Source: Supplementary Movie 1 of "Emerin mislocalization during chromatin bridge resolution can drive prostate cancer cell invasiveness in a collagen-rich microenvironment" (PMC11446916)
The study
The authors examine Emerin, a membrane protein of the nuclear envelope that is also present in the endoplasmic reticulum, in human prostate cancer cells and patient samples. They ask how micronuclei (small chromatin-containing bodies separate from the main nucleus) arise, and how they relate to Emerin's location and to cell behaviour.

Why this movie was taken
To follow Emerin in living cells through division. The cells are PC-3 human prostate cancer cells stably expressing EGFP-tagged Emerin, on collagen-coated glass, treated with the topoisomerase II inhibitor ICRF-193 (written IRCF-193 in the caption). Emerin signal is colour coded by intensity (scale not given), apparently laid over a transmitted-light image shown in purple. DNA is not labelled. Single panel, Leica SP8 confocal, one frame every 5 min, clock printed from 0 to 630 min. Scale bar 10 µm.

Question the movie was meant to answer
Where is Emerin before, during and after division of a drug-treated cell, and does its distribution change over time?

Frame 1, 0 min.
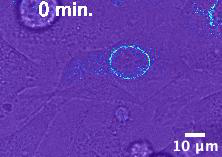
The central PC-3 cell is in interphase with a closed nuclear envelope, and its EGFP-Emerin forms a thin, nearly continuous rim around an oval nucleus about 20 µm long. Emerin is a tail-anchored membrane protein. In other work it is inserted in the ER, diffuses through the continuous outer membrane and pore membrane, and is retained at the inner nuclear membrane by binding lamins, especially lamin A/C, and the chromatin protein BAF. The strong rim fits that retention, while the weak, grainy signal in the cytoplasm on one side of the nucleus is probably the ER pool. The neighbour at the field edge also carries a bright Emerin line, probably part of its own envelope.

At mitosis, the envelope normally breaks down, Emerin disperses into the ER, and it returns as membranes re-cover the chromosomes in late anaphase and telophase. ICRF-193 holds topoisomerase II as a closed clamp, so sister DNAs stay entangled; cells may delay in G2 or missegregate chromatin into bridges and micronuclei. The experiment asks where Emerin goes when it reassembles on such chromatin. The smooth outline and flat, spread cell give no sign of mitotic entry yet, and I see no separate Emerin-rimmed micronucleus. With DNA unlabelled, a micronucleus lacking Emerin could be missed.

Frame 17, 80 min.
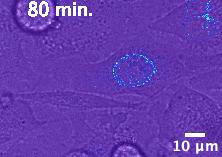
The central cell stays in interphase for these 80 minutes: its nuclear envelope never opens, and EGFP-Emerin still outlines one oval nucleus, which shifts about 5 µm as the cell and its neighbours reshape and crawl. If it is bound for division, it is probably still in G2, perhaps delayed by ICRF-193, but Emerin alone cannot reveal cell-cycle stage. The rim becomes dimmer and more dotted, and the cytoplasmic Emerin beside the nucleus fades. Bleaching or a slight focus change could explain both, so I would not infer that Emerin is leaving the envelope or that the ER pool is being drawn into it.

A separate granular body, about 6 µm across and already visible in transmitted light at the start, shows Emerin-channel signal from 15 to 40 min, then fades and is gone by 80 min. It lies away from the nucleus, apparently outside this cell, and is filled rather than rimmed. It is probably a cell fragment passing through focus, although autofluorescence is possible; nothing shows it is a micronucleus.

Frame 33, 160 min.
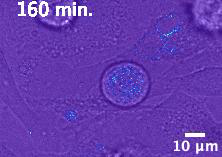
The central cell has entered mitosis, so ICRF-193 has not held it in G2. Its spread edges draw in from about 95 min, and by 135 min it is lens-shaped, with a closed Emerin rim around a clear interior. At 140 min the rim can still be traced, but Emerin grains already lie across the nuclear interior; by 145 min the rim is gone and Emerin fills the still-oval cell. By 160 min the cell is a sphere about 23 µm across. The envelope therefore comes apart within 5–10 minutes, before rounding is complete. In other work, mitotic phosphorylation weakens Emerin's contacts with BAF and lamins and Emerin is absorbed into the ER (PMC11926407), while adhesion loss and cortical tension round the cell. No clear Emerin-free chromosome plate is visible, so I cannot tell prometaphase from metaphase.

The rim's recovery before breakdown argues against bleaching as the main cause of the earlier dimming. The neighbour's Emerin forms loops and lines, probably a folded or lobed envelope. A filled Emerin-positive body outside the dividing cell appears before envelope breakdown, so it is not a product of this mitosis.

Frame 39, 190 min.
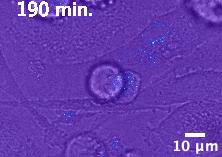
The cell has divided, so ICRF-193 has not stopped anaphase onset or cleavage. From 165 to 175 min, EGFP-Emerin surrounds a dimmer centre, probably because mitotic ER is excluded from the spindle and chromosomes; this suggests a plate viewed partly along the spindle axis, though DNA is unlabelled. At 180 min there is still one round cell, slightly narrower. By 185 min there are two overlapping daughters, about 40–50 minutes after envelope breakdown. Their overlap and different focus suggest a tilted division.

At 185 min Emerin is brightest where the daughters meet; by 190 min it is weaker and spread through the overlap and one daughter. In other work, Emerin concentrates on the chromatin "core" as the envelope reforms, so this could be early reassembly, possibly on lagging or bridging DNA, but stacked ER membranes could look the same. Neither daughter shows a closed rim or clear micronucleus. The other daughter's weak signal may mean its chromatin lies outside the focal plane, so unequal inheritance of Emerin is not established.

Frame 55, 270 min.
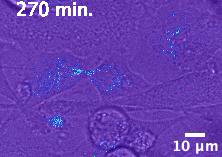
The two daughters rebuild their nuclei while staying joined by an Emerin-rich bridge, as expected if ICRF-193 left sister DNAs entangled. By 200 min, EGFP-Emerin surrounds a dim centre in one daughter, probably its new nucleus; by 205 min it is brightest in a strand about 8 µm long between the daughters. Emerin in both shows that the earlier one-sided signal was not unequal inheritance. The daughters flatten by about 215 min, but the strand persists to 270 min, thinner and dimmer than at first and continuous with signal on both sides.

The strand is probably chromatin wrapped in nuclear membrane. In other work, Emerin's "core" zone lies on the telophase chromosomes and can survive as a pore-free patch in early G1 nuclei (PMC11926407), so persistence alone is not unusual; what is unusual is that the strongest signal stays between the daughters for over an hour. One nucleus now tapers toward it, suggesting tension, as other work finds in daughter nuclei joined by chromatin bridges (PMC12528419). ER in the intercellular bridge remains possible without a DNA label. The other daughter's Emerin forms irregular lines, perhaps a lobed envelope. I see no clear micronucleus; the filled body remains separate from both daughters.

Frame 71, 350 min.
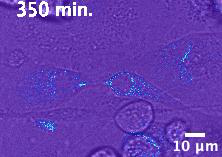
The daughters pull apart, and the Emerin-rich link between them thins, then loses its middle. EGFP-Emerin still spans the junction at 325 min, weakens by 335 min, and by 350 min is missing across a gap of about 9 µm, roughly 165 minutes after cleavage. A bright stub remains at the tip of one daughter, facing a pointed Emerin-rich end on its sister. Cell crawling probably stretched a membrane-wrapped chromatin bridge until it broke or became too thin to detect. Retraction of ER during late separation would look similar, and a faint transmitted-light thread suggests the cells may still be connected.

The sister's envelope is now clear: a nearly closed rim about 10 µm across at 335 min, with grainy Emerin, probably ER, on its far side by 350 min. The other daughter has only a patchy outline, so its stub could be bridge remnant, ER or a forming micronucleus; no separate rim distinguishes these. The neighbour's paired loops around 285–295 min support a lobed nucleus.

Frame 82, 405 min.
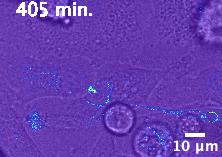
The last visible link between the daughters gives way, and an Emerin-rich body gathers at the slower daughter's tip. A thin thread still joins the two tips at 365–370 min, while the tip's Emerin stretches from a compact spot into a streak and then a faint dotted line; by 375 min I detect no thread across a gap of about 10 µm. The focus reappears at 380 min, draws back about 6 µm by 395 min, and is bright and compact, about 4 µm across, at 405 min. Stretch, loss of the link, then recoil is what a broken bridge would do. The authors' caption reports an Emerin-rich micronucleus forming after the bridge resolves. In companion recordings, the bodies they call Emerin-rich micronuclei look filled, about 4–5 µm across and brighter than the envelope, so lack of a rim is no argument against one. Without a DNA label a collapsed, membrane-rich remnant remains possible, and overlap with the neighbour's nucleus, which has migrated over, makes its ownership less certain.

The other daughter migrates away. Its nucleus travels about 45 µm by 395 min, roughly 1 µm/min, trailing an Emerin-positive process about 40 µm long by 405 min, probably ER in a retracting rear. At 400 min a ring about 6 µm across, brighter than its rim had been, appears near its nucleus; by 405 min only a curved part remains. It may be a micronucleus or part of the nucleus cut small by focus.

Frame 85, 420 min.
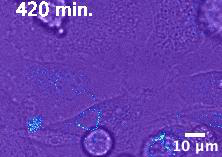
The faster daughter pulls in its rear as it leaves. The free end of its Emerin-positive process advances about 20 µm between 405 and 415 min, mostly in the last five minutes, and by 420 min only faint signal remains near the field edge. Such fast shortening fits release of rear adhesions and actomyosin recoil, with ER and any stretched nuclear membrane carried along. The curved rim leaves view too, so its identity stays unresolved.

In the slower daughter, the compact Emerin focus draws out into a streak about 8 µm long at 410 min, shrinks to a spot by 415 min, and leaves only a weak dotted line by 420 min. The body is soft or still tethered; a stretched Emerin-rich micronucleus and a membrane-rich bridge remnant both allow this, and loss of focus could explain the fading. The neighbour's edge now runs between this line and the neighbour's nearly closed nuclear rim, as that nucleus moves away, so the body probably belongs to the daughter.

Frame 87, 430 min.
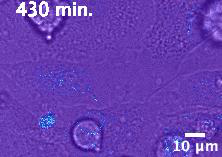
The slower daughter keeps a scatter of Emerin puncta but still shows no closed nuclear rim. Its hazy signal, roughly 25–30 µm long, could be ER or the surface of a flattened nucleus cut near tangentially. The weak line at its tip reduces to one or two spots at 425 min and a streak of about 2 µm by 430 min. The Emerin-rich body may be dwindling, but since the daughter's whole nucleus is poorly defined at this time, it may equally lie outside the focal plane, so its fading does not settle whether it is a micronucleus or bridge remnant.

The neighbour's nucleus continues away from the daughter, and its rim goes from nearly closed to faint and broken. A rounded, probably loosely attached cell moves over it as this happens, so overlap or refocusing explains the loss better than envelope breakdown. Emerin dots seen within the round cell's outline may partly be that envelope showing through.

The filled body moves about 5 µm, opposite to the round cell's sideways drift, so bulk flow does not explain both movements. It remains unrimmed and of unknown origin.

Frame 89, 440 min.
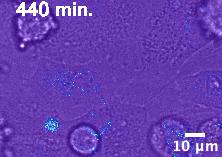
The slower daughter probably has a rebuilt nucleus after all. By 435 min Emerin puncta begin to line the upper and lower margins of a dimmer area, and by 440 min they trace a broken loop about 12 µm across on the side nearest the old bridge, with the haze, probably ER, on the other side. This fits an envelope returning to focus better than one assembling only now, over four hours after cleavage. The few Emerin spots at the daughter's tip persist and shift about 4 µm in the same direction, so the remnant seems to travel with this cell; it still has no rim.

The round cell slides off the neighbour's nucleus by 435 min. The Emerin dots within its outline largely disappear while a slanting Emerin line, about 8–10 µm long, shows beside it, supporting overlap rather than envelope breakdown, although the full rim has not reappeared. The filled body drifts about 3 µm, unrimmed.

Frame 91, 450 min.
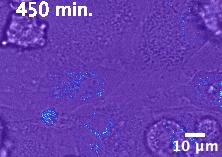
The slower daughter's nucleus is now convincingly rebuilt, with Emerin held at its envelope and also present in the cytoplasm. EGFP-Emerin traces an arc around a dim interior about 12 µm across, clearest at 445 min, while grainy signal, probably ER, stays on the side away from the old bridge. By 445 min the remnant spots lie almost against the rim, and by 450 min only a bright patch on that margin remains. The Emerin-rich body may have been drawn up to the nucleus or may have left focus.

The neighbour's envelope reappears as a cup about 13 µm wide once the round cell moves away and leaves view, which rules strongly against envelope breakdown. Dots beyond the cup are probably its ER.

Bright Emerin also appears in a cell at the field edge. This is probably a different cell rather than the faster daughter returning: its refractile granule was already entering at 420–425 min, while the departing daughter's Emerin still lay about 17 µm away, beyond a cell margin. The filled body stays put until 445 min, then shifts about 4 µm, dimmer and still unrimmed.

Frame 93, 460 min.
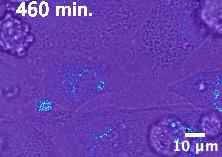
The slower daughter keeps its rebuilt nucleus and carries a micronucleus candidate. EGFP-Emerin still curves around the dim interior, with probable ER on the far side. On the margin that faced the old bridge, the bright patch becomes a compact, streaky cluster at 455 min, then by 460 min a small loop about 3–4 by 5 µm with a hint of a dim centre. Bridge chromatin wrapped in Emerin-rich membrane could look like this, but so could a nuclear bud, an envelope fold or clumped remnant membrane. In other work both micronuclei and nuclear buds arise from chromatin bridges (PMC2851613). With no DNA label, what matters is whether an Emerin-rich body persists here. Its position favours the remnant having stayed with the nucleus.

The cell at the field edge moves inward, bringing a curved Emerin rim into view, so its signal includes a nuclear envelope; it is probably not the departed daughter. The neighbour's cup shrinks to a short line, probably a focus change. The filled body drifts about 7 µm and compacts, with only an ambiguous hint of a darker centre.

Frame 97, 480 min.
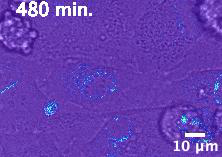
The slower daughter maintains one continuous nucleus, with an Emerin-rich spot still on its old-bridge margin. Its EGFP-Emerin outline is nearly closed by 480 min, about 16 by 13 µm, with probable ER trailing as the nucleus moves roughly 6 µm toward its old-bridge side. The small loop on that margin does not persist: it is a compact patch at 465–470 min, scattered puncta at 475 min and a short spot flush with the rim at 480 min. The apparent loop was therefore probably grain or focus, but loss of the loop does not exclude a micronucleus, because bodies the authors call Emerin-rich micronuclei look filled. A filled micronucleus, a bud, an envelope fold and absorbed bridge membrane all remain possible.

The neighbour's envelope reopens from a line into a cup, confirming that its earlier shrinkage was a focus change. Near the round cell, Emerin traces an angular outline at 465–470 min, probably another overlapping nucleus, and a bright focus about 3 µm across is present by 480 min, too new to interpret. A straight Emerin line entering from the opposite field edge has no clear owner. The filled body again lacks a rim, so its hinted centre was probably noise.

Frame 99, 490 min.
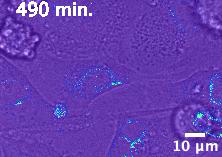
The slower daughter's nucleus tapers toward the old-bridge side, where EGFP-Emerin brightens from a short spot into a streak about 5 µm long that points outward by 490 min. The nucleus is otherwise still rimmed, with probable ER behind it. The repeated return of Emerin to this site favours a lasting structure over noise: a membrane fold, a bridge stub or an attached micronucleus, perhaps under tension as the cell moves. Its drawn-out shape shows that it is deformable or tethered but does not reveal its contents.

The focus near the round cell persists through 490 min. It moves about 8 µm roughly with that cell, and at 490 min adjoins a 6–7 µm ring beside other envelope lines. This could be a micronucleus, a nuclear lobe or overlapping membranes.

The neighbour's envelope bends into a branched V, supporting a folded nucleus. The straight line at the opposite field edge gives way to a faint curved outline, probably an incoming nucleus. That cell's advancing edge meets the filled body, which moves about 4 µm and may be carried along.

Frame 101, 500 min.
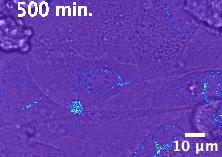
The slower daughter keeps its nucleus intact while the Emerin-rich fold or bridge stub stays attached to it. EGFP-Emerin still arches over the dim interior, though the lower margin is poorly defined. As the nucleus shifts about 3 µm toward the old-bridge side, the streak dims and becomes a forked line about 9 µm long, joining the rim and pointing outward. A drawn-out membrane fold under tension fits this better than a rounded micronucleus.

The filled body travels about 8 µm alongside the neighbouring cell's advancing edge, strengthening the idea that this cell pushes or carries it. It remains unrimmed. In that cell, the Emerin focus lengthens into a slanting line, probably an envelope margin or fold.

The focus and ring near the round cell persist at 495 min, then give way to scattered dots as that cell moves outward, leaving their identity unresolved. The lobed neighbour's nucleus moves about 12 µm away, with an Emerin arc now visible above its V-shaped fold. Another envelope appears beneath the other rounded cell, whose link to the lineage is unknown.

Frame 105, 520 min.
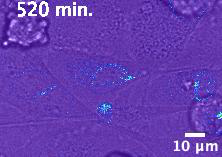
The slower daughter keeps its nucleus closed, and the Emerin-rich tip repeatedly extends and shortens while staying attached, as a tethered body, bridge stub or membrane fold under fluctuating tension might. EGFP-Emerin weakens there at 505 min, when an isolated spot lies about 8–10 µm ahead, draws out to about 11 µm at 515 min, then compacts to roughly 5 µm at 520 min. By then the rim is nearly closed, about 18 by 10 µm, with probable ER behind it. Whether the tip contains a micronucleus cannot be read from Emerin alone, and focus may contribute to the changes.

The neighbouring cell's edge and Emerin line keep advancing, and the filled body travels about 15 µm the same way, fastest from 505 to 515 min. A fainter Emerin patch moves along with it, so both may belong to one carried fragment. A blebbed, Emerin-negative rounded cell also drifts inward, probably dying. The opposing cell's envelope shifts the other way, arguing against stage drift. The lobed neighbour leaves view.

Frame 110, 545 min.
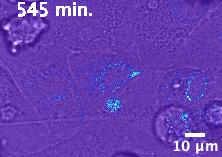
The slower daughter keeps its Emerin-rich tip attached to the nucleus six hours after cleavage, so this is a lasting feature rather than debris being cleared. EGFP-Emerin there is bright, filled and about 5 µm long from 535 min onward, moving forward with the nucleus. An attached Emerin-rich micronucleus, a bud or a membrane-rich bridge stub could all look like this. The rim becomes a horseshoe as its lower margin fades, more likely from tilt or focus than rupture.

The opposing cell's envelope resolves into a closed oval, about 10 by 14 µm, while its outline draws in by 540–545 min. The first cell looked similar before division, so this could be mitotic entry or simply detachment.

The round cell moves about 17 µm inward, and the Emerin focus at its margin travels with it, dimming and returning. It may belong to that cell, as a micronucleus, lobe or membrane clump, or to a cell overlapping it.

The filled body stalls, merges with its fainter patch into one sphere, then shifts about 3–4 µm after 540 min, supporting a single fragment. The blebbed cell stays Emerin-negative and changes shape.

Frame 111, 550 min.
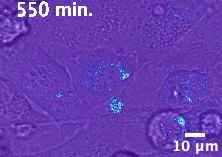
The slower daughter's nucleus edges back about 3 µm, away from the old-bridge side, and its Emerin-rich tip goes with it. The tip retracts about 4–5 µm, from an outward streak to a compact, bright patch about 4 µm across against the rim. A body still joined to the envelope would recoil like this when tension eases. The patch is clearly brighter than the rest of the rim, and its size and position resemble the bodies the authors call Emerin-rich micronuclei in this cell line, but a fold or bud would also fit.

The opposing cell still has an oval envelope, with a dimmer, more scattered Emerin outline. Slight blur or tilt is as likely as early breakdown, and the cell tapers on one side rather than becoming more spherical, so mitotic entry gains no support yet.

The round cell shifts about 4 µm and the Emerin focus at its margin follows, brighter and compact; the two move together, whether or not the focus lies inside that cell. The filled body barely moves, while the blebbed cell drifts about 9 µm toward the edge, probably loosely attached.

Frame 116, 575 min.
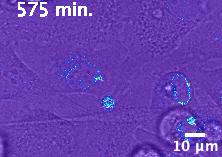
The slower daughter reverses direction, and its Emerin-rich body goes with the nucleus. Both shift about 13–14 µm away from the old-bridge side, mostly between 555 and 570 min, so the body now trails. EGFP-Emerin there stays compact and filled, about 3–4 µm across, against the rim and far brighter than any other part of it. It has rounded up instead of drawing out, which strengthens the resemblance to the Emerin-rich micronuclei in the authors' companion recordings. Its constant contact with the rim means that a bud, fold or retracted bridge stub is not excluded, and without a DNA label its contents remain unknown.

The opposing cell draws in around its nucleus, while its envelope sharpens into a bright, closed oval about 9 by 16 µm. The earlier dimming was therefore focus or tilt, not breakdown. The first cell looked similar before mitosis, but detachment is still possible.

Near the round cell, the Emerin focus persists above a partial envelope arc, perhaps as a lobe or micronucleus. The neighbour's Emerin line retreats out of view, yet the filled body moves only about 4 µm, so that cell probably pushed it rather than holding it.

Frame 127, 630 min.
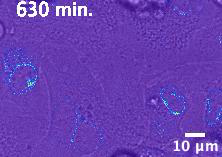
The slower daughter migrates away from the old-bridge side and carries its Emerin-rich body at the trailing end of an intact nucleus. The nucleus travels about 30 µm in 55 minutes, the cell narrowing to a pointed rear at 610–620 min. By 630 min, EGFP-Emerin forms a rounder, nearly closed rim about 15 µm across, probably as rear tension eases, with likely ER beside it. The body, about 3–4 µm across, remains brighter than the rim over seven hours after cleavage. In the last frame it lies just inside the rim's outline rather than beyond it, as a body resting over or under the nucleus would, though an infolded envelope could too. This fits the authors' reading of an Emerin-rich micronucleus formed after bridge resolution; physical separation from the nucleus and DNA content are not shown.

The opposing cell keeps its envelope and appears flatter by 630 min, so its earlier compaction did not lead to mitosis here. As the round cell leaves, the nearby envelope shifts relative to its outline and persists beside it; that envelope, and perhaps its bright focus, more likely belongs to an overlapping cell.

The filled body loses Emerin signal by 600 min while its sphere remains visible, from defocus or signal loss. Another partial envelope enters below.

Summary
Emerin is a membrane protein that, in other work, is held at the interphase nuclear envelope by lamins and BAF and is absorbed into the ER in mitosis (PMC11926407). Here EGFP-Emerin rims one oval nucleus until 135–140 min. The rim disappears by 145 min as Emerin fills the rounding cell, and around 165–175 min it surrounds a dim centre, probably the spindle and chromosomes. Two daughters are visible by 185 min, so ICRF-193 did not block division. From 200–205 min Emerin outlines a rebuilding nucleus and concentrates in a strand between the daughters, probably a membrane-wrapped chromatin bridge. The strand thins as they crawl apart and loses its Emerin-rich middle by 350 min; a fine thread is last seen at 370 min. Emerin at the slower daughter's tip then draws back about 6 µm and compacts by 395–405 min. The faster daughter, its rim clear from 335 min, reaches the field edge at about 395 min and has mostly left by 420 min. The slower daughter's rim, only patchy earlier, becomes convincing at 440–450 min, probably because of focus, and its nucleus carries a bright Emerin-rich body at the old-bridge side until 630 min.

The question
The movie largely answers where Emerin is. It is at the envelope before division (0–140 min), throughout the cell during it (145–180 min), and afterwards at the rebuilt envelopes, probably the ER, and the inter-daughter link (200–335 min). It then becomes uneven, with a compact body on the slower daughter's nucleus much brighter than the rim (clearest at 535–630 min). The authors' caption calls the outcome an Emerin-rich micronucleus formed after bridge resolution, and the body resembles those in their companion movies: filled, a few µm across and against the nucleus. This movie alone does not show that it contains DNA or is separate from the nucleus, and a micronucleus lacking Emerin would be missed. Timing is limited by 5-min sampling and one focal plane. With one complete division and no untreated control, the effect of ICRF-193 cannot be judged.

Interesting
1. The link outlasts its Emerin-rich middle: a thread joins the daughters until 370 min, about 185 minutes after cleavage, and its loss is followed by recoil of Emerin at one tip. Migration may stretch and break a chromatin bridge. I am fairly confident in the sequence, less that the thread was chromatin. Label DNA and ER, and block myosin or migration.

2. Emerin stays concentrated where the nucleus once faced the bridge, stretching and compacting yet travelling with the nucleus to 630 min. A micronucleus is the authors' reading; a bud, fold or bridge stub could also retain Emerin through BAF, lamin A or excess membrane. A ring about 6 µm across, brighter than the envelope had been, also appears by the faster daughter's nucleus at 400 min, perhaps a second such body. Image DNA, BAF and lamin A in 3D, measure Emerin exchange by FRAP, and use correlative electron microscopy.

3. A filled Emerin-positive body outside the dividing cell, already present before envelope breakdown, later moves as another cell's edge advances. It may be a shed cell fragment pushed by that cell; I am fairly unsure, and autofluorescence is possible. Test with membrane and DNA dyes, EGFP-negative controls, and mixed cultures of differently tagged cells.

